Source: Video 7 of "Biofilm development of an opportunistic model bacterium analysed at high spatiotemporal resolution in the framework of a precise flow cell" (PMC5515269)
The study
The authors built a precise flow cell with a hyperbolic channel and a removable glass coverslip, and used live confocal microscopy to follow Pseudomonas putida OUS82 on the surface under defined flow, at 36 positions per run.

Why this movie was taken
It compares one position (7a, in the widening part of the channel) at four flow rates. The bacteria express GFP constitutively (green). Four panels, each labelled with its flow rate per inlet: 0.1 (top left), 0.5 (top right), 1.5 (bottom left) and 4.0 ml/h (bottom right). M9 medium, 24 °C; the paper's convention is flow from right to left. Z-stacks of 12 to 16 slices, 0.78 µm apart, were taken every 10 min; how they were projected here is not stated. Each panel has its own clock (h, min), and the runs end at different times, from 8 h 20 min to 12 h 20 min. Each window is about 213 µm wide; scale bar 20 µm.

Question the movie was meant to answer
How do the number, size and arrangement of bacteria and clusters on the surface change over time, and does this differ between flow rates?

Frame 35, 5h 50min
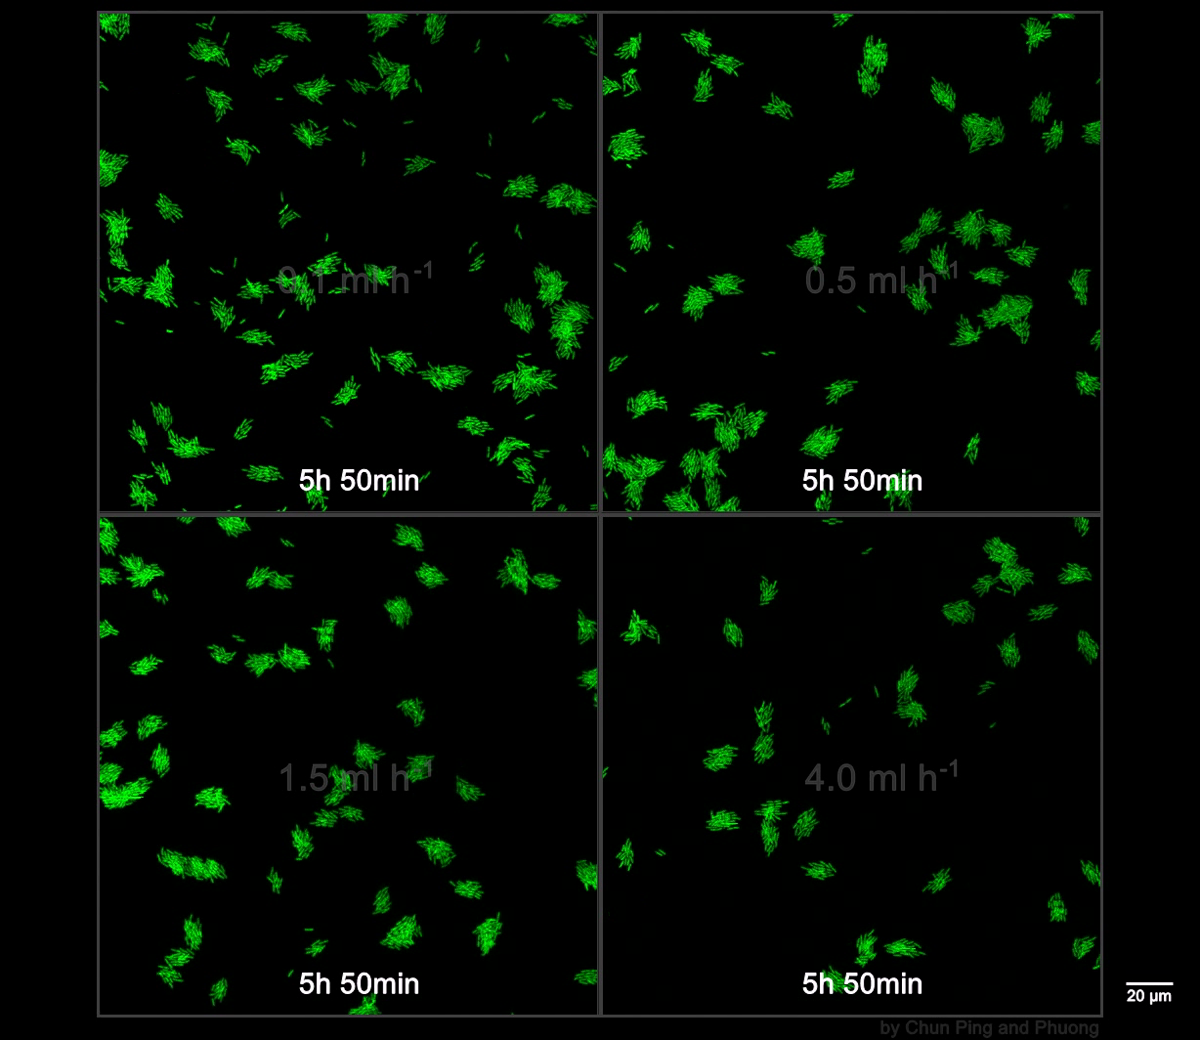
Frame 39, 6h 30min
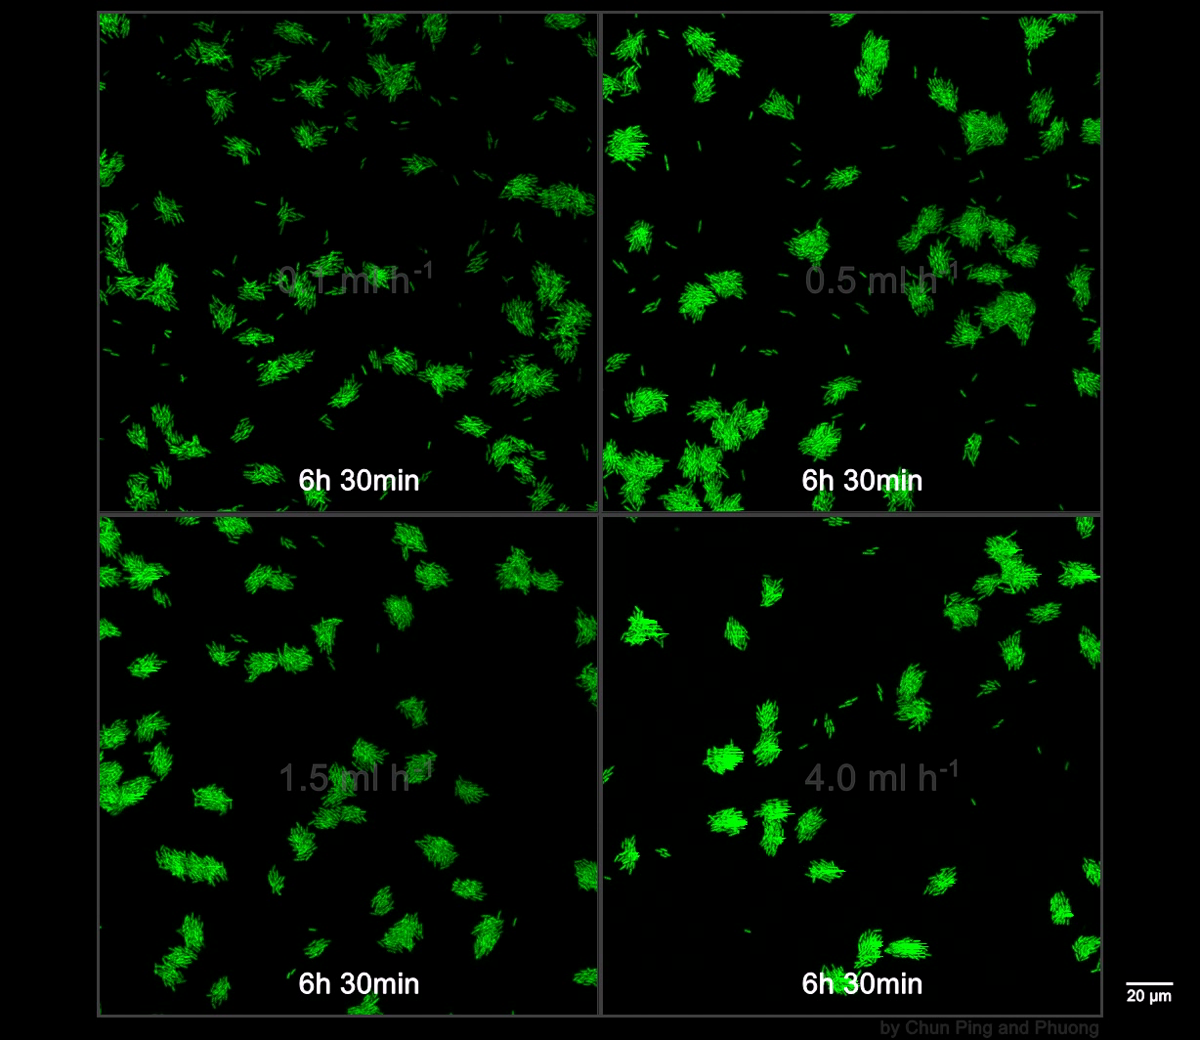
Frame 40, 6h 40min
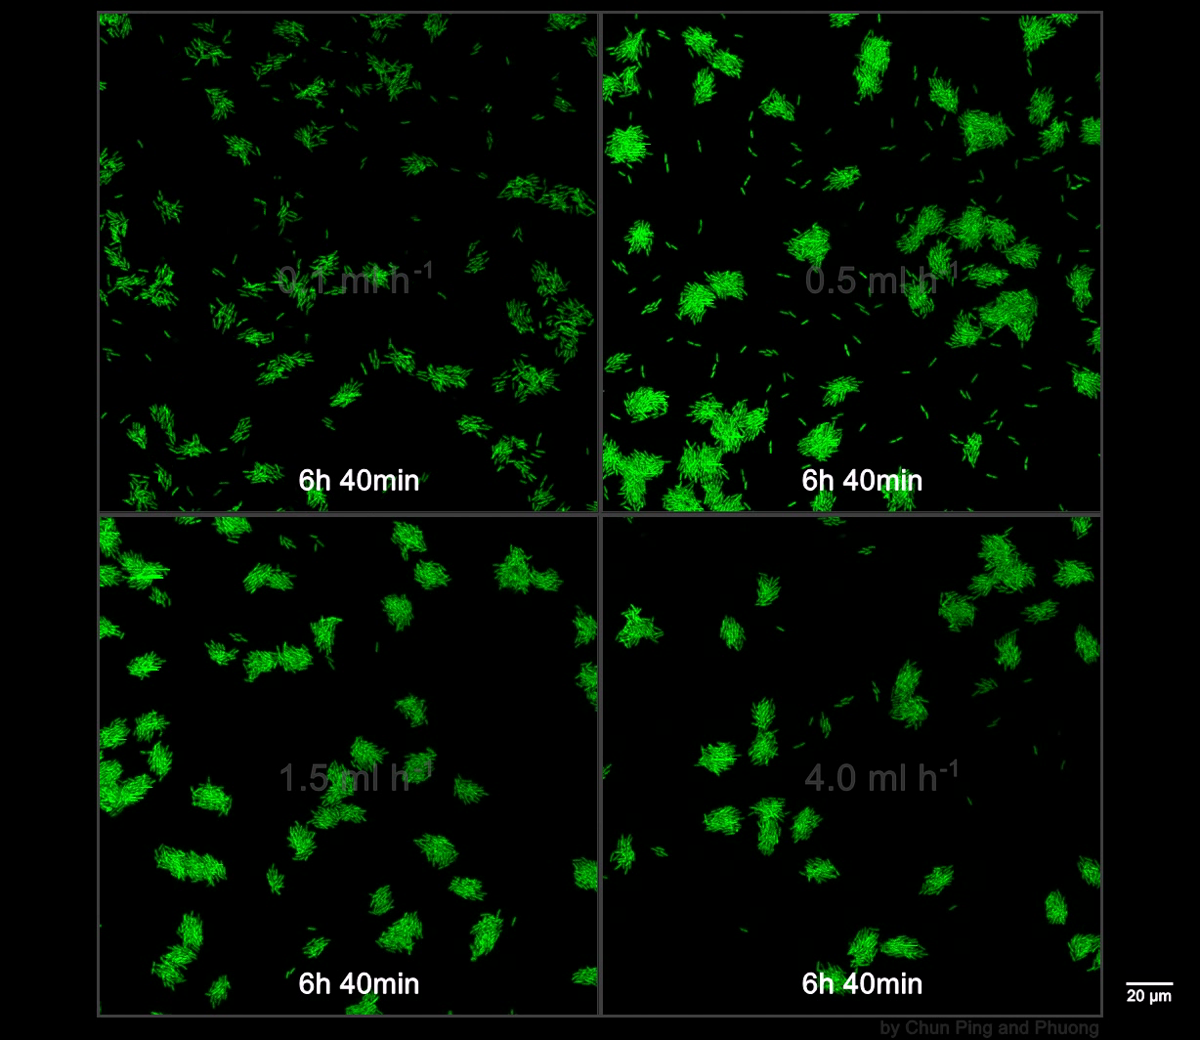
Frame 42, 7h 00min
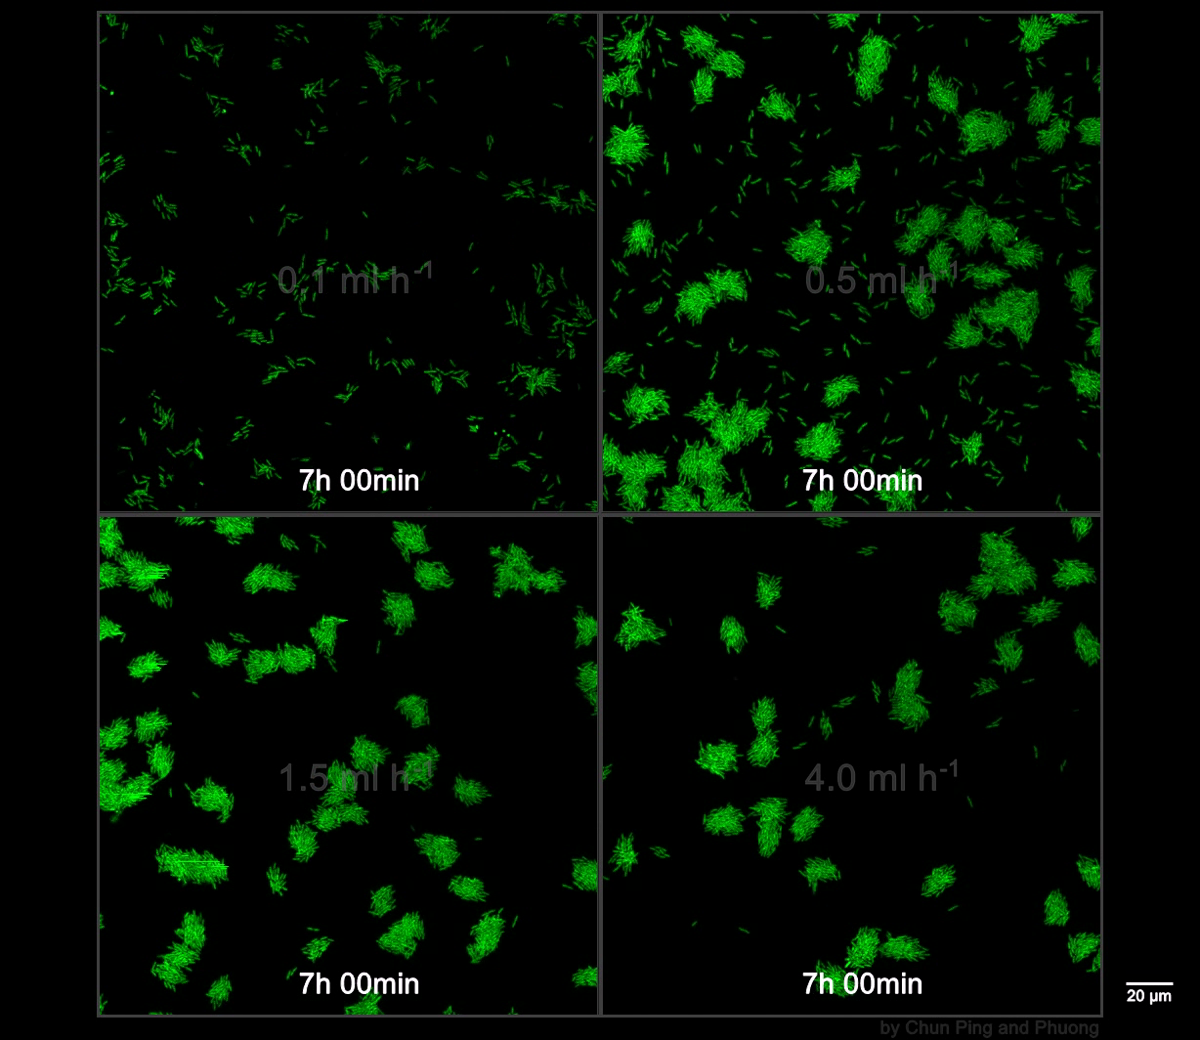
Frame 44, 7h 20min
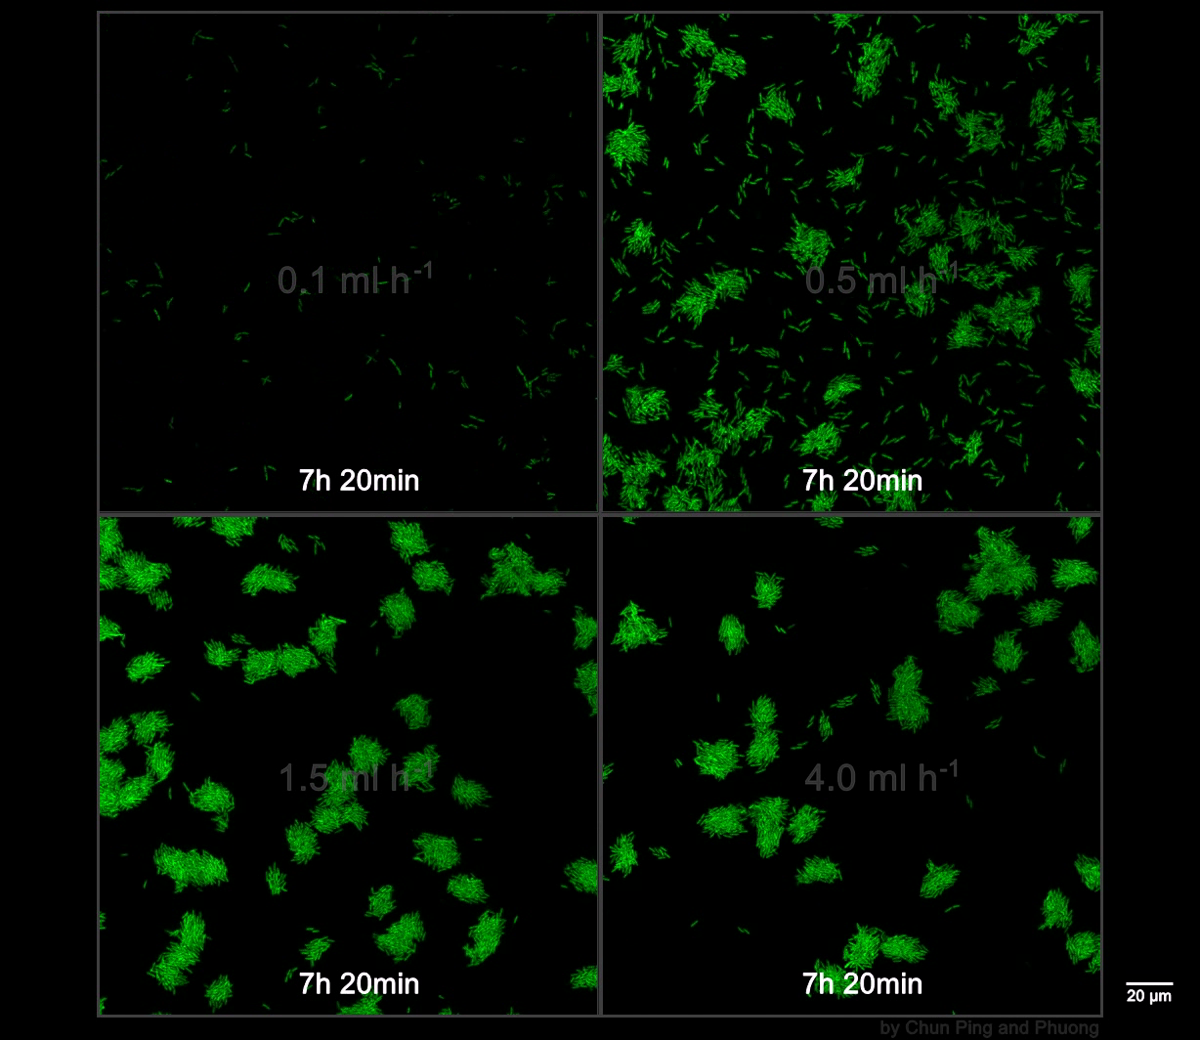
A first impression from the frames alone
A wave of single cells lands on bare glass shortly before the resident clones open. Seen: at 0.1, 0.5 and 4.0 ml/h, single P. putida rods appear between still-compact clones tens of minutes before those clones open. The clearest case is 4.0 ml/h: glass nearly bare at 8h30, covered by singles at 8h50, with general break-up near 9h30. At 1.5 ml/h the influx and the loosening nearly coincide. Established: hour-long doublings cannot make so many separated cells in 10-20 min. Inference: the cells were released elsewhere, probably upstream, and still adhere. The influx could be a passive warning that depletion is spreading along the channel, or arriving cells could hasten local release by consuming oxygen or carbon or by carrying a signal. The background does not explain this order.

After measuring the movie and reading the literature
Loose bacteria settle before neighbouring clusters break up
In one run of this flow channel, at 0.5 ml/h, single Pseudomonas putida cells stuck to bare glass at least 20 min before nearby clusters shrank in 35 of 36 fields, but the lead was a trickle or close to simultaneous at the other three flow rates, and where the cells came from and whether they affect the break-up was not tested.

Pseudomonas putida grows here as separate clones on glass until the clones fall apart. The first reader saw loose rods land between clones beforehand and suggested that they come from upstream and may warn of, or hasten, break-up. Neither origin nor causation can be tested in these movies: cells are not distinguishably labelled, the inlet was not imaged and nothing was added.

The rods are real. At 0.5 ml/h they climb from 6 to 174 in the field at 7a between 6h10 and 7h00 while dense clone area still grows; it falls from 7h10 (pictures). At 0.1 ml/h there is a trickle of about 30 cells. At 4.0 ml/h, named the clearest case, the lead is only about 10 min, and at 1.5 ml/h the two coincide. Across fields, rods come at least 20 min before shrinkage in 35 of 36 at 0.5 ml/h, 33 at 0.1, 16 at 1.5 and 6 at 4.0. With a stricter onset against the biomass peak the counts are 35, 11, 5 and 4. Only 0.5 ml/h, one run, passes both. Landed rods mostly stay at 0.1 and 0.5 ml/h; at 1.5 and 4.0 ml/h about half are gone by the next frame as clones loosen.

New rods are not crowded beside clones, though a few small samples lean downstream. Most probably settle from the liquid, which fits mixed local swimmers as well as imports. At 1.5 and 4.0 ml/h rods appear first downstream, matching the paper's account that dispersal starts near the outlet, so opened upstream fields are not the source. At 0.5 ml/h the influx is close to channel-wide, but the field nearest the inlet is late and sparse, which speaks against import. Rod density does not predict opening at 0.5 ml/h; at 4.0 ml/h it does, where rods may simply be the first product of opening.

The paper already says that many single bacteria detached from still-growing clusters and newly attached cells then grew, and it mentions drift from upstream; Figure 4 shows cluster number surging while large clusters remain. An earlier P. putida study reports cells leaving microcolonies and re-attaching to glass between them before collapse. Starvation-driven release is established.

My reading, inferred: early shedding and re-settlement before a general dispersal, ordinary in kind. What is left is the timing map, with one unreplicated early influx at 0.5 ml/h.

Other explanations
1. Imported cells from inlet or tubing. Untested: not imaged. For: at 0.5 ml/h onset is within frames 39-40.3 at all positions at threshold 12, no trend with position (rho 0.04). Against: position 1, nearest the inlet, is among the last and sparsest at 0.5 ml/h (frame 42.3 against 39.7 at position 7 at threshold 20; 478 against 1292 per mm2 at 6h30); at 4.0 ml/h it is the last to fill (1792 against 9163 per mm2 at position 12, 8h50). About 20% at 0.5 ml/h, lower elsewhere.
2. Arrivals hasten local opening. Untested: needs added washed cells. For: at 4.0 ml/h fields with more singles open earlier, even within a column (rho -0.50, -0.69, -0.65 at 8h30, 8h40, 8h50); 1.5 ml/h at 7h50 is weak (-0.32, p 0.05). Against: at 0.5 ml/h there is no link (rho -0.18, p 0.3; within-column -0.07, p 0.7, at 6h40), nor within columns at 0.1 ml/h (0.12, -0.05, 0.05). At 4.0 ml/h singles may be the first product of opening. About 7%.
3. Only neighbouring clones in the same field shed them. Not excluded; swimming would flatten the profile. About 25% as sole source; it overlaps the best explanation.
4. Division or display artefact. Rejected for 0.5 and 4.0 ml/h by new separated sites and stable brightness; at 0.1 ml/h some later singles may be growth of earlier arrivals.

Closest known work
Nearest: PMC4309448 (opened, passages read). P. putida IsoF cells leave microcolonies and are washed away or re-attach to glass in the voids between them; sudden microcolony collapse follows at high density. Same: species, singles settling between microcolonies before collapse. Left as new: lead times at many positions along one channel at four flow rates, and the early channel-wide influx in the 0.5 ml/h run.
PMC5741744 (opened, passages read): starvation drives P. putida dispersal through BifA, LapG and LapA; supports a shared depletion cue; no re-settlement in the passages read.
PMC3856045 (search abstract only): continuous single-cell detachment from Pseudomonas sp. CT07 biofilms.
PMC4511412 (search abstract only): model of quorum-sensing-induced detachment, distinguishing slow single-cell dispersal from sloughing.

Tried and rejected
Gain change as cause (rejected). Repeated frames at the influx (rejected). Walking off from neighbours (no enrichment beside clones; small downstream excesses in some small samples). Release by already opened upstream fields (rejected at 1.5 and 4.0 ml/h). Arrivals as trigger (no link at 0.5 or 0.1 ml/h within columns; ambiguous at 4.0).
The lead depends on the definition: at 0.1 ml/h a strict onset gives a median of -1 frame against the biomass peak, while the 10%-of-maximum onset gives +5 to +6 frames against the 15% drop. At 0.5 ml/h it is +3 and +4 to +5; at 1.5 ml/h -1 and +1 to +2; at 4.0 ml/h 0 and 0 to +1. The 36-position movies have 2.1 um pixels and miss dim singles for about one frame (7a, 4.0 ml/h).

